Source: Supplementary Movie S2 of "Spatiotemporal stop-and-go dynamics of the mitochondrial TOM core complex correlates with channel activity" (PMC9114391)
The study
The authors purify the TOM core complex (TOM-CC), the protein import pore of the mitochondrial outer membrane with two Tom40 pores, from the fungus Neurospora crassa. They place it in an artificial droplet interface lipid bilayer resting on an agarose hydrogel and record ion flux optically, without electrodes or applied voltage. There are no cells.

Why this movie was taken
It illustrates how one fluorescent spot is tracked and measured. Calcium crossing the membrane through TOM-CC lights up the dye Fluo-8, imaged by TIRF with 488 nm light; the protein itself is unlabelled. Left: TIRF image with a box on the tracked spot (scale bar 3 µm). Top right: colour-coded intensity map around the spot (scale bar in pixels; 0.16 µm per pixel), and X and Y profiles with a 2D Gaussian fit. Bottom right: fitted amplitude over the 60 s recording, with dashed thresholds; green, yellow and red mark high (SH), intermediate (SI) and low (SL) amplitude. Recorded at 47.5 frames per second; a clock is printed. The membrane is probably on unmodified agarose.

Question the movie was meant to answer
How does the calcium signal at a single TOM-CC behave over time?

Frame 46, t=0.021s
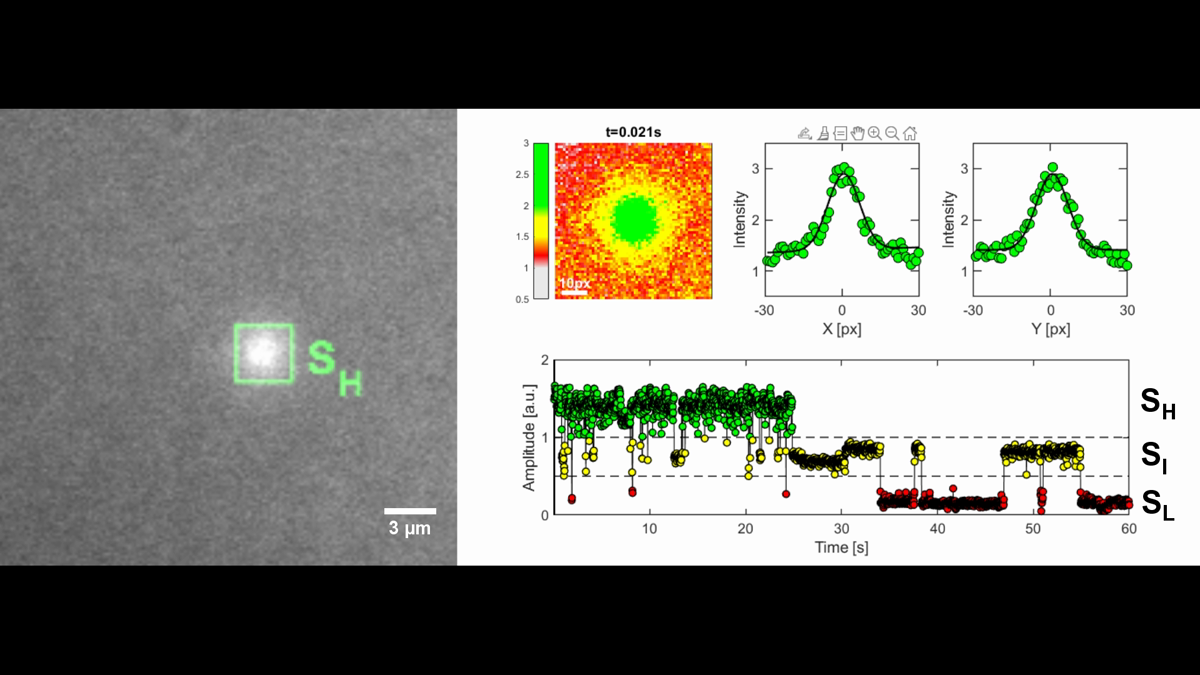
The TOM core complex is the main gateway for nuclear-encoded proteins entering mitochondria. In the fungus, two Tom40 β-barrels, held together by Tom22 and accompanied by small Tom subunits, thread unfolded precursors across the outer membrane. Here the purified complex sits in an artificial bilayer with no precursor, receptor partners or applied voltage, so calcium runs down its own gradient through whatever pore is open. Fluo-8 brightens on binding that calcium just past the membrane, and TIRF restricts detection to this thin layer. The experiment therefore asks whether one unlabelled complex changes its permeability over time, and in what steps.

At the start the complex is highly conductive, in S_H: the fitted peak rises to about 3 over a background near 1.4, an amplitude of roughly 1.5. The natural reading is that both Tom40 pores are open, though one frame cannot prove it. The glow is about 2–3 µm wide, far larger than a complex of some ten nanometres, because it marks a plume of calcium-bound dye spreading from the pore mouth. Its single, near-symmetric peak fits one point-like source. The surrounding membrane shows no other spot, so calcium leakage through bare lipid appears small.

The pre-plotted trace already covers all 60 s and shows three discrete levels ahead.

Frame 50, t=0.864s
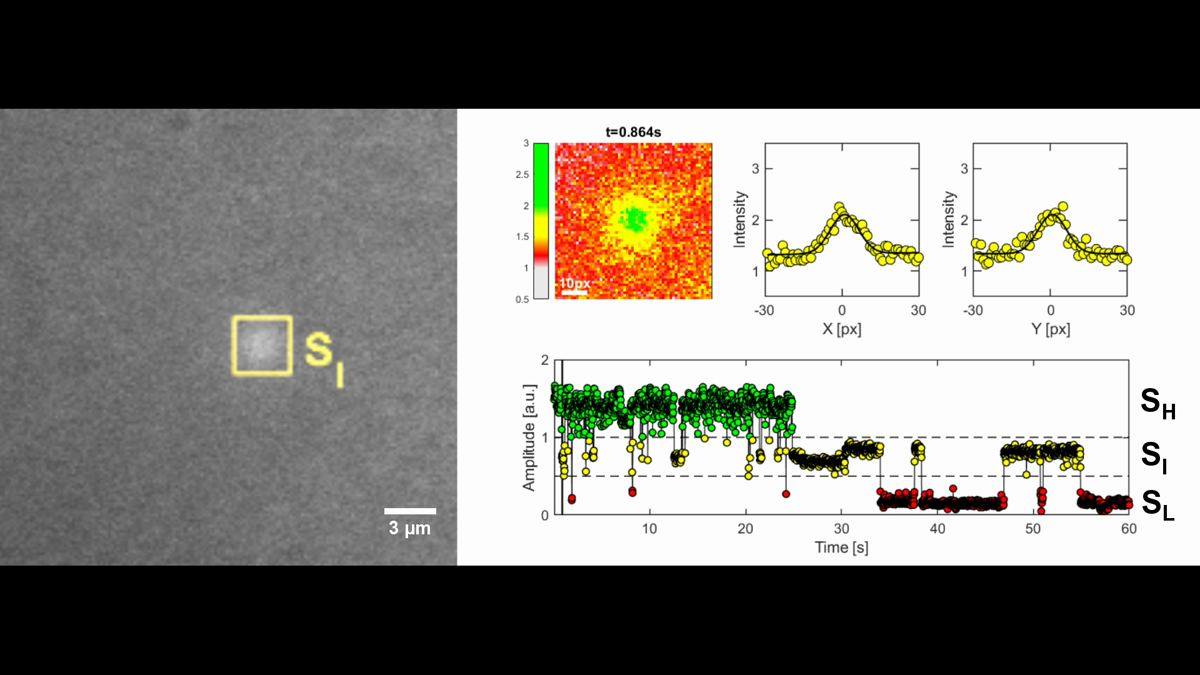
The complex has roughly halved its calcium conduction in one step, as expected if one of its two Tom40 pores closes while the other stays open. Flux holds in S_H through 0.653 s, then falls to S_I by 0.864 s: fitted amplitude drops from about 1.5 to 0.75 while background stays near 1.35. The peak stays single and of similar width, so one source has weakened. Dye bleaching is unlikely, because fresh Fluo-8 diffuses in and the plotted trace soon returns to S_H. A partial constriction shared by both pores would also fit. With no applied voltage, gating is spontaneous or triggered by a local interaction.

The complex also moves in the bilayer. While in S_H it shifts by about 1 µm within 0.2 s, then comes most of the way back, consistent with free lateral diffusion. Its last displacement, spanning the switch, is only about 0.3 µm. That could be chance, or the complex may have touched the agarose beneath and stalled as it closed; its position over the coming frames should distinguish these.

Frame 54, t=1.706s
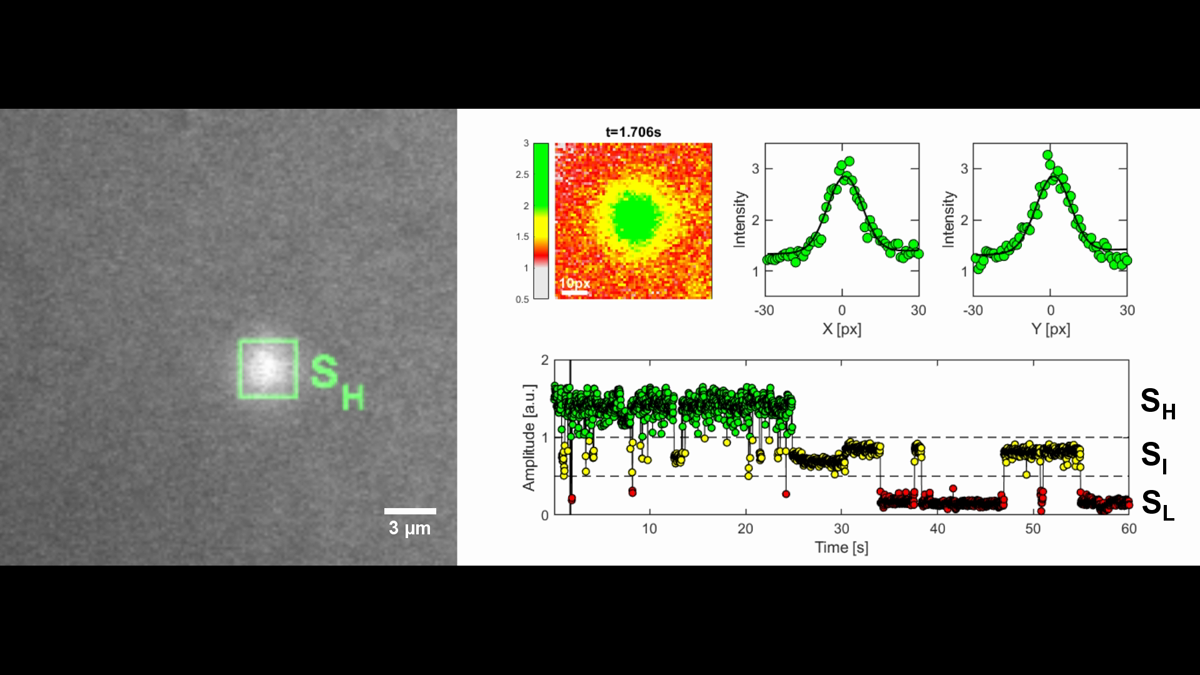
The complex reopens on its own, so its partial closure is a reversible gating event and not damage or loss of a pore. It is still in S_I at 1.074 s, with the amplitude down from about 0.75 to 0.6, then by 1.285 s it is back near 1.5. Every image through 1.706 s shows S_H, although the full-rate trace has one more momentary S_I point near 1.4 s. Return to the original level with one symmetric peak also rules out bleaching and supports a second pore switching on again, though a shared constriction could do the same. The dip within S_I may be flicker of the remaining open pore.

Movement recovers with flux. The complex shifts only about 0.2 µm during the S_I interval, then about 0.8 µm across the reopening and 0.4–0.5 µm per 0.2 s in S_H. This favours the stalling idea: a brief catch on the agarose, probably through a protruding domain such as Tom22's, then release. A handful of steps cannot exclude chance, or say whether release precedes opening.

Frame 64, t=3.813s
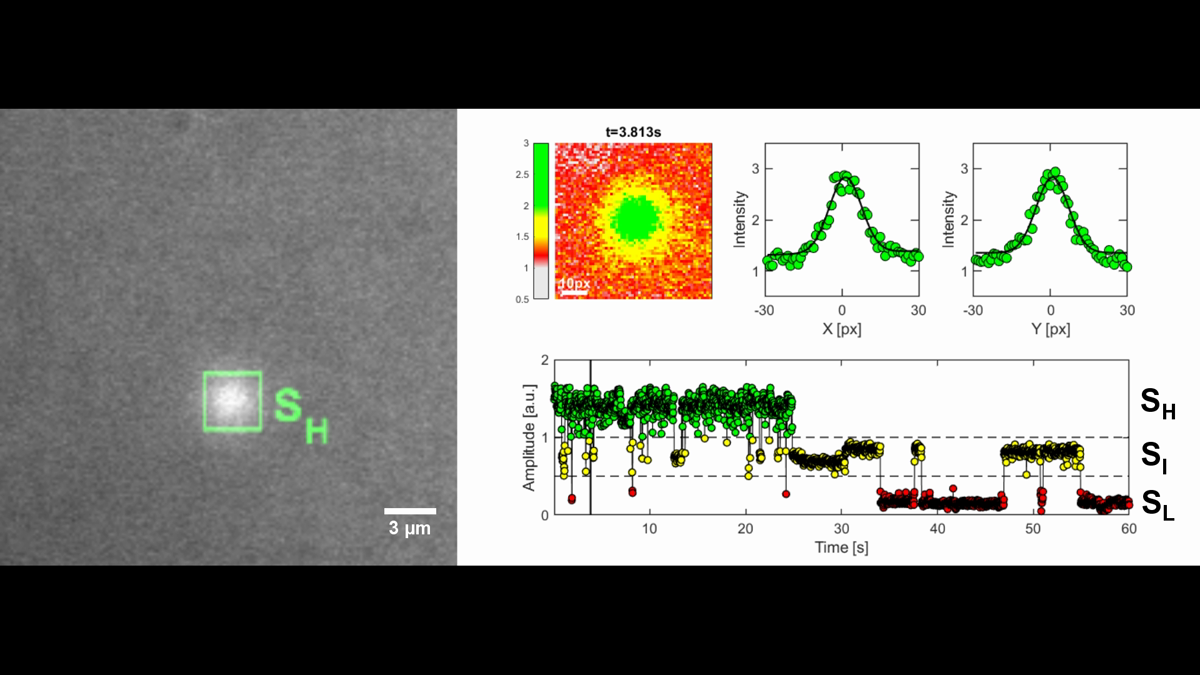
The complex stays mainly in its high-conductance form, probably with both Tom40 pores open, and wanders freely in the bilayer. Every image sampled here shows S_H, with a single symmetric calcium peak of about 1.1–1.5 in amplitude.

The full-rate trace adds brief closures that fall between these images: a drop to about 0.2 (S_L) near 1.8–1.9 s, then short S_I dips at roughly 3.3–3.7 s. If the S_L drop is gating and not a failed fit, both pores shut almost together and reopened within about 0.2 s, so the complex can leave full closure quickly. It did not stop to do so: between the images on either side, 0.2 s apart, it moved 1.7 µm, its largest step here.

Over 2.1 s the complex moves about 2.8 µm net, with a turn and uneven steps. These give a rough diffusion coefficient between 0.5 and 0.9 µm²/s, plausible for an unanchored membrane protein. One S_H step of 0.2 s covers only about 0.3 µm, as small as those in S_I, so my earlier support for stalling was too strong. Longer S_I or S_L dwells are the better test.

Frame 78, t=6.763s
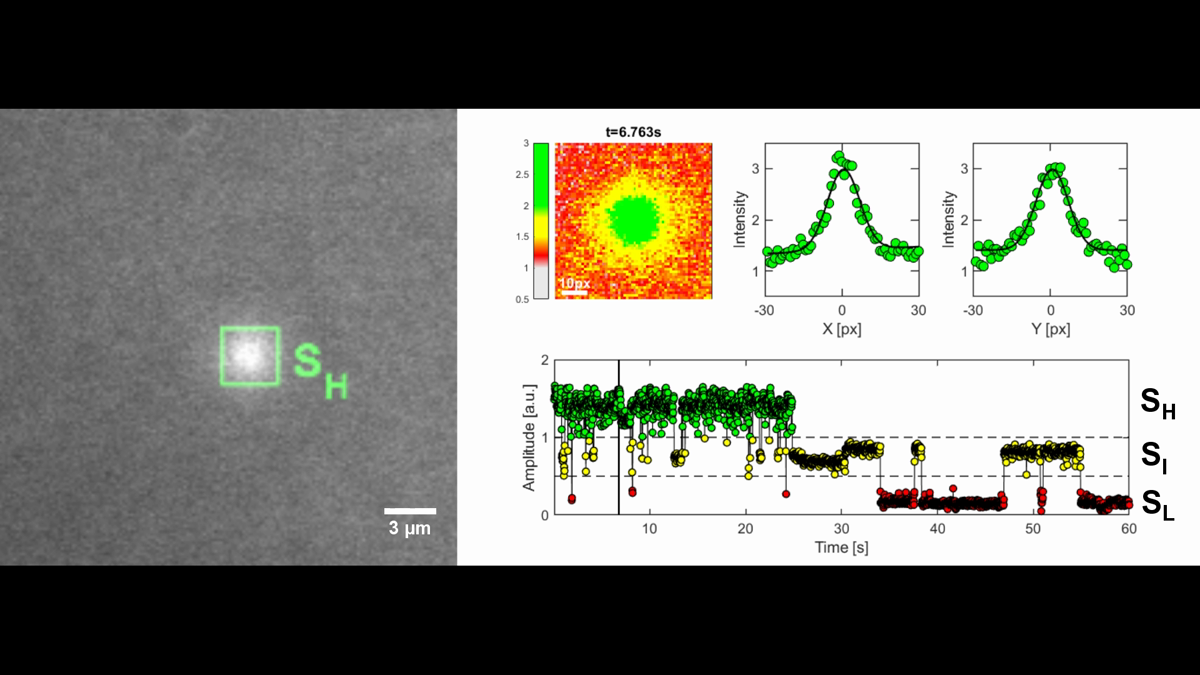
The complex stays predominantly in S_H, with both Tom40 pores probably open, and keeps diffusing freely. Every sampled image shows S_H, with one symmetric calcium peak of about 1.3–1.6 in amplitude. A few S_I points in the full-rate trace near 4.1 s mark another brief partial closure, after which S_H holds for over 2 s. The amplitude differences among the images fall within the scatter of that level, so they give no evidence of a further gating step.

Calcium flux barely changes as the complex moves 3.5 µm between 5.709 and 6.341 s, so the open state does not depend on one favourable patch of membrane. It ended only 0.3 µm from its start between 5.288 and 5.709 s, but it had gone about 0.5 µm away and come back, so this was wandering and not a pause.

The long run is made of three steps of 0.9–1.5 µm and is within reach of ordinary diffusion. Taken with the earlier steps, the movement fits a coefficient of about 0.7 µm²/s, or roughly 0.7 µm per 0.2 s. With almost no closed time sampled, this interval cannot test whether stalling and gating are coupled.

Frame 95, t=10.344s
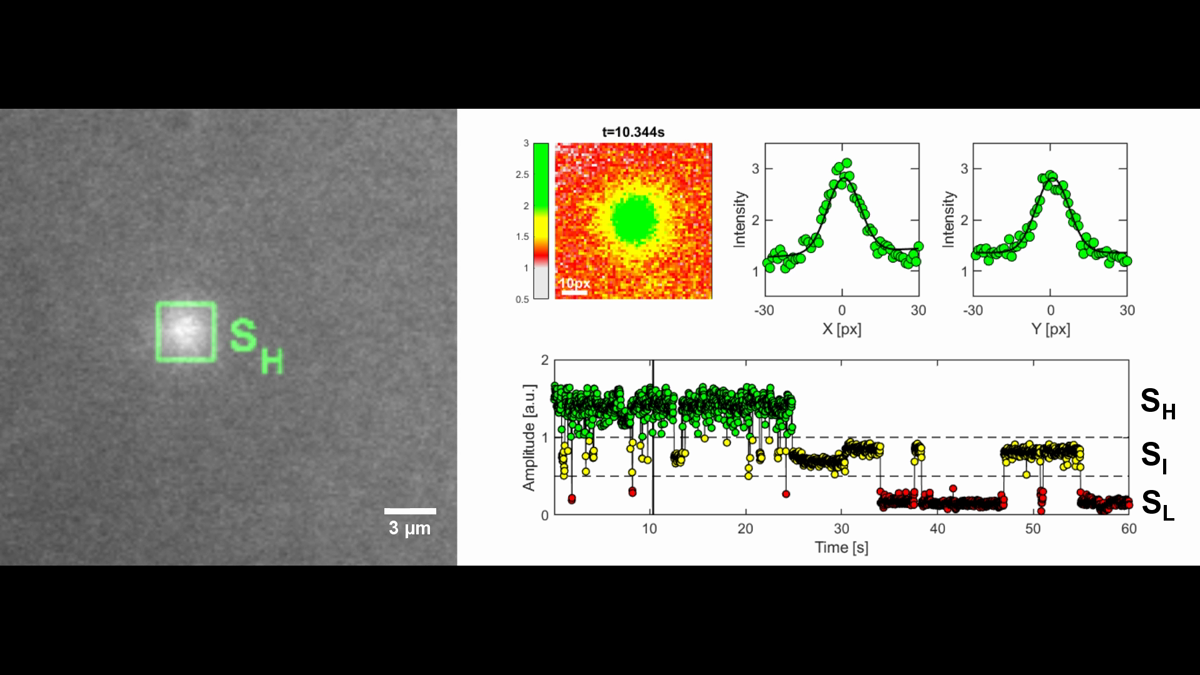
The complex stops for about a second while still highly conductive, then closes for a moment as it moves off again, the best hint so far that catching on the agarose and gating are linked. It stays within about 0.1 µm in every image from 6.97 to 8.03 s, whereas a free complex would move about 0.7 µm between each pair, so this is a true pause. Flux drops by only about 12% during it, and the full-rate trace runs lower and tighter within S_H, near 1.2. The lower level could mean slight constriction of the pores or local bleaching of dye around a fixed source. A still plume would be less smeared and should peak higher, so stillness alone does not explain it.

Just after 8 s the trace dips through S_I to about 0.3 (S_L), and by 8.24 s the complex is 0.5 µm away and back in S_H near 1.4. The full closure therefore coincides with release and did not hold through the pause: being held does not by itself shut the pores. Further short S_I points between about 9 and 10 s come while the complex is moving, so brief partial closures do not need a pause.

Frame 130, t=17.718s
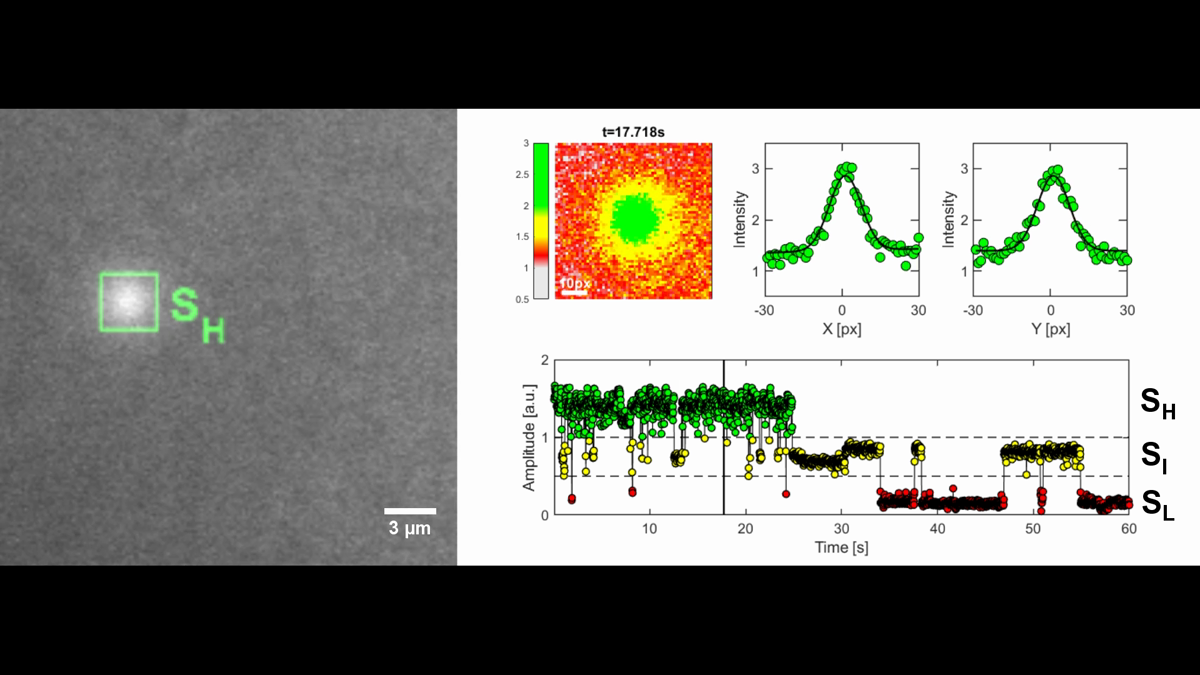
The complex stops dead and makes a longer visit to its half-conducting state, then reopens fully as it moves off. The full-rate trace places S_I at roughly 12.6–13.4 s; a single symmetric calcium peak remains, but its amplitude is about 0.7, half of S_H. This fits one Tom40 pore staying open, and the tight plateau suggests a stable conformation more than rapid flicker. By 13.50 s amplitude is back near 1.5, so the whole permeability is recovered.

In all four images from 12.66 to 13.29 s the complex keeps its place within about 0.1 µm. It was 0.9 µm away 0.2 s before, in S_H, and has moved 0.6 µm by 13.50 s, again in S_H. Arrest and partial closure therefore begin and end together, to within 0.2 s, which strengthens the link between weak agarose contact and gating. Which comes first is not resolved. This hold reached S_I whereas the one near 7 s stayed in S_H, so contacts may differ in strength or in the part of the complex they touch.

On either side, the complex keeps diffusing: from 10.3 to 12.4 s it wanders in S_H and ends near its start, and later it covers up to 4 µm in 1.3 s.

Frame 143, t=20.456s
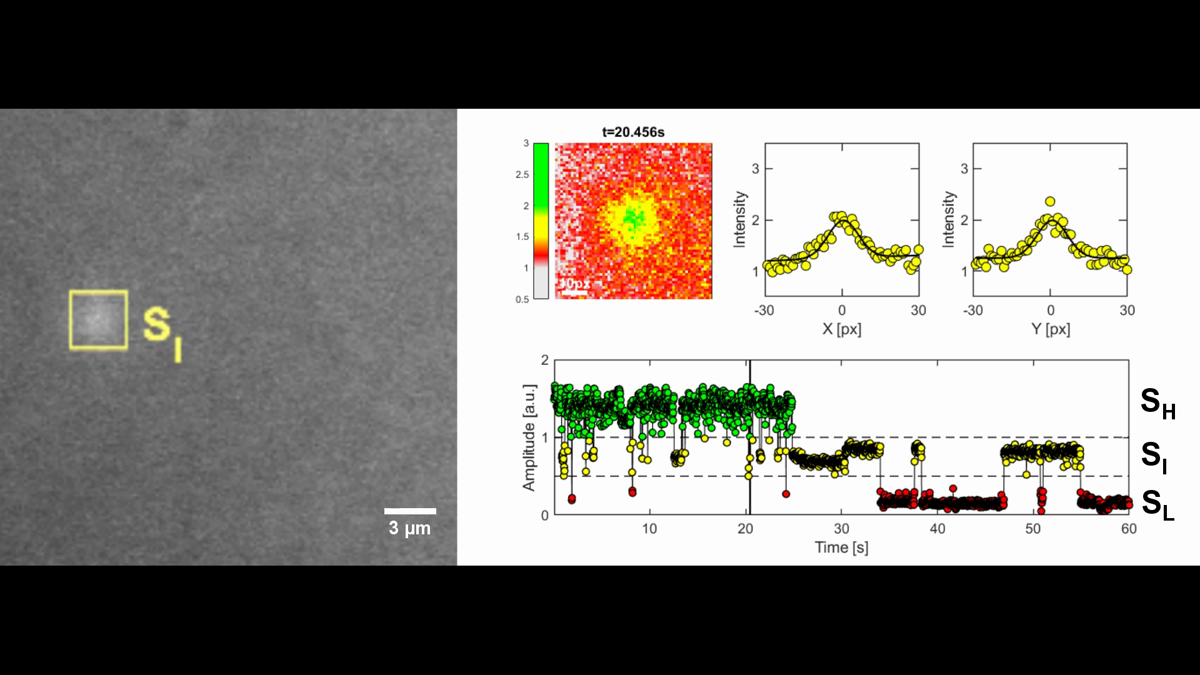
The complex keeps diffusing with both Tom40 pores probably open, then loses about half its calcium flux, as expected if one pore closes. It holds S_H through 20.035 s with a fitted amplitude of roughly 1.2–1.5. By 20.456 s a single centred peak remains, at about 0.75 over a nearly unchanged background. The dip to 1.2 at 19.192 s recovers within about 0.8 s and lies in the S_H scatter, so it is not a separate step. The full-rate trace shows only a few S_I points here, between about 20.2 and 20.6 s, and an early return to S_H, so this is a brief flicker unlike the plateau near 13 s.

The complex moves freely up to the closure, about 0.8 µm in each of the two 0.2 s steps before it, and then slows to about 0.25 µm in the step that ends in S_I. So it may have been caught as one pore closed, but a free complex takes a step this short about one time in ten. Where it goes next will tell the two apart.

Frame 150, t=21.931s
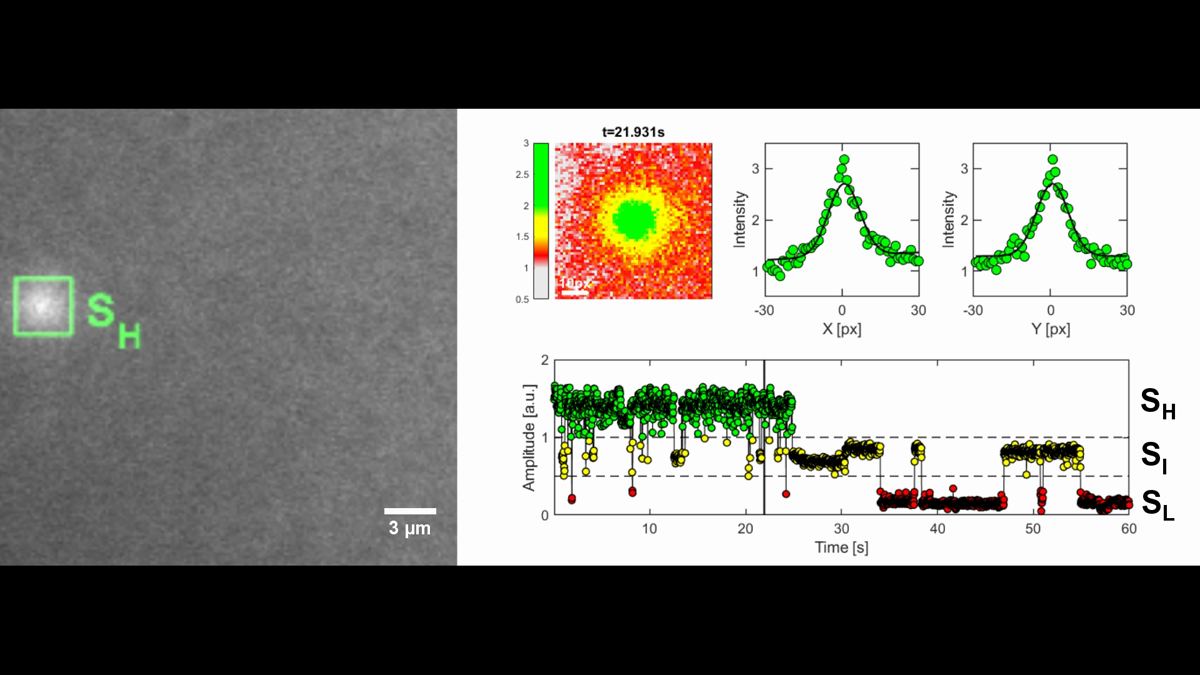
The complex shows two short half-closures about a second apart, and the first comes with a brief stop. It is back in S_H by 20.667 s, with fitted amplitude rising from about 0.75 to 1.6. By 21.510 s it is again in S_I at about 0.8, and by 21.721 s it has recovered to roughly 1.4. The repeated intermediate level fits one Tom40 pore closing briefly while the other conducts, though a partial constriction of both remains possible.

After the first closure the complex stays within about 0.15 µm from 20.456 to 20.878 s, where a free complex would move about 1 µm, and then travels about 2.1 µm in the next 0.42 s. Full flux has already returned by 20.667 s, at least 0.2 s before it moves off. If agarose contact is involved, the pore can reopen while the complex is still held. Across the second closure and reopening it moves about 0.4 µm per 0.2 s, then 1.3 µm, so that closure shows no clear stop. Brief closures therefore occur both with and without a pause.

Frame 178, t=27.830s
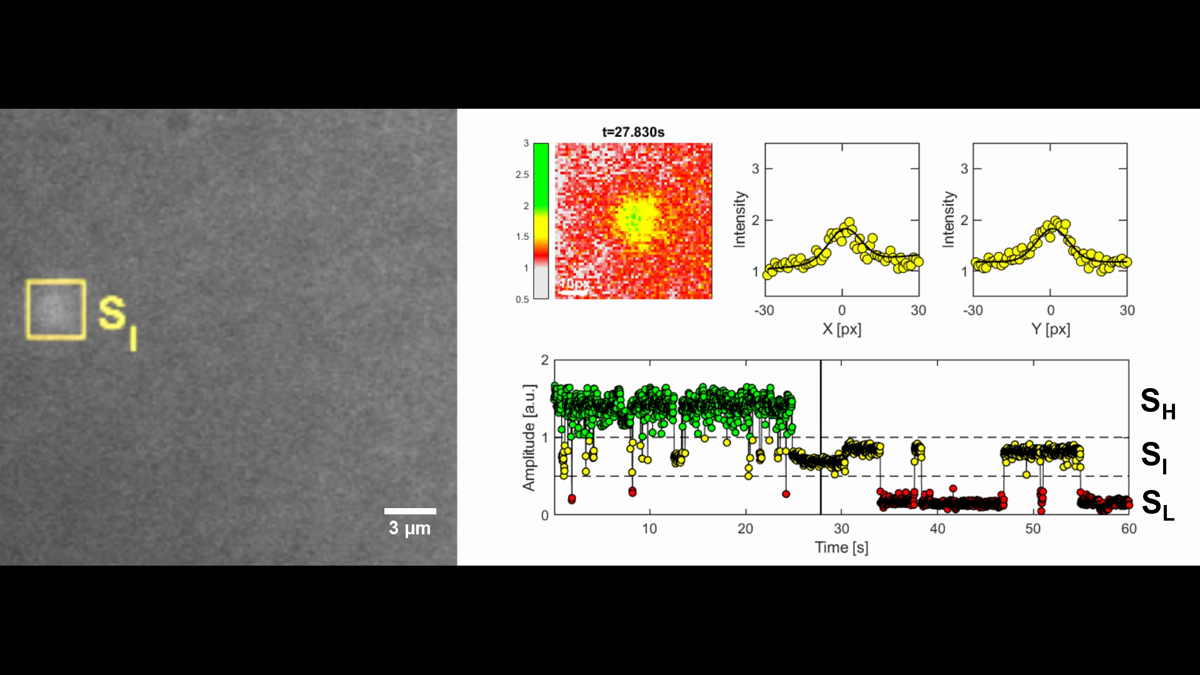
The complex has now stopped moving and settled into its half-conducting state, a longer version of what it did near 13 s. Before this it still wandered in S_H, with brief S_I points and a momentary S_L drop near 24.2 s in the full-rate trace. At 24.67 s it is in S_H, and by 24.88 s it is in lasting S_I. From then to 27.830 s it stays within about 0.15 µm, whereas roughly 2.8 µm would be expected at 0.7 µm²/s. The dim plume remains centred in the fit, so this is real arrest and not lost tracking.

A longer-lived catch on the agarose, probably through Tom22, could stabilise one closed Tom40 pore. In simulations of the same fungal complex, restraining Tom22 on its intermembrane-space side shifts a helix inside Tom40 and narrows the pore [PMC12648644]. Arrest and closure fall within the same 0.2 s here, so closure could instead have favoured the catch. Flux persists, so arrest does not require full closure. Amplitude sags from about 0.8 to 0.65, perhaps from dye bleaching around a fixed source or slight narrowing of the open pore.

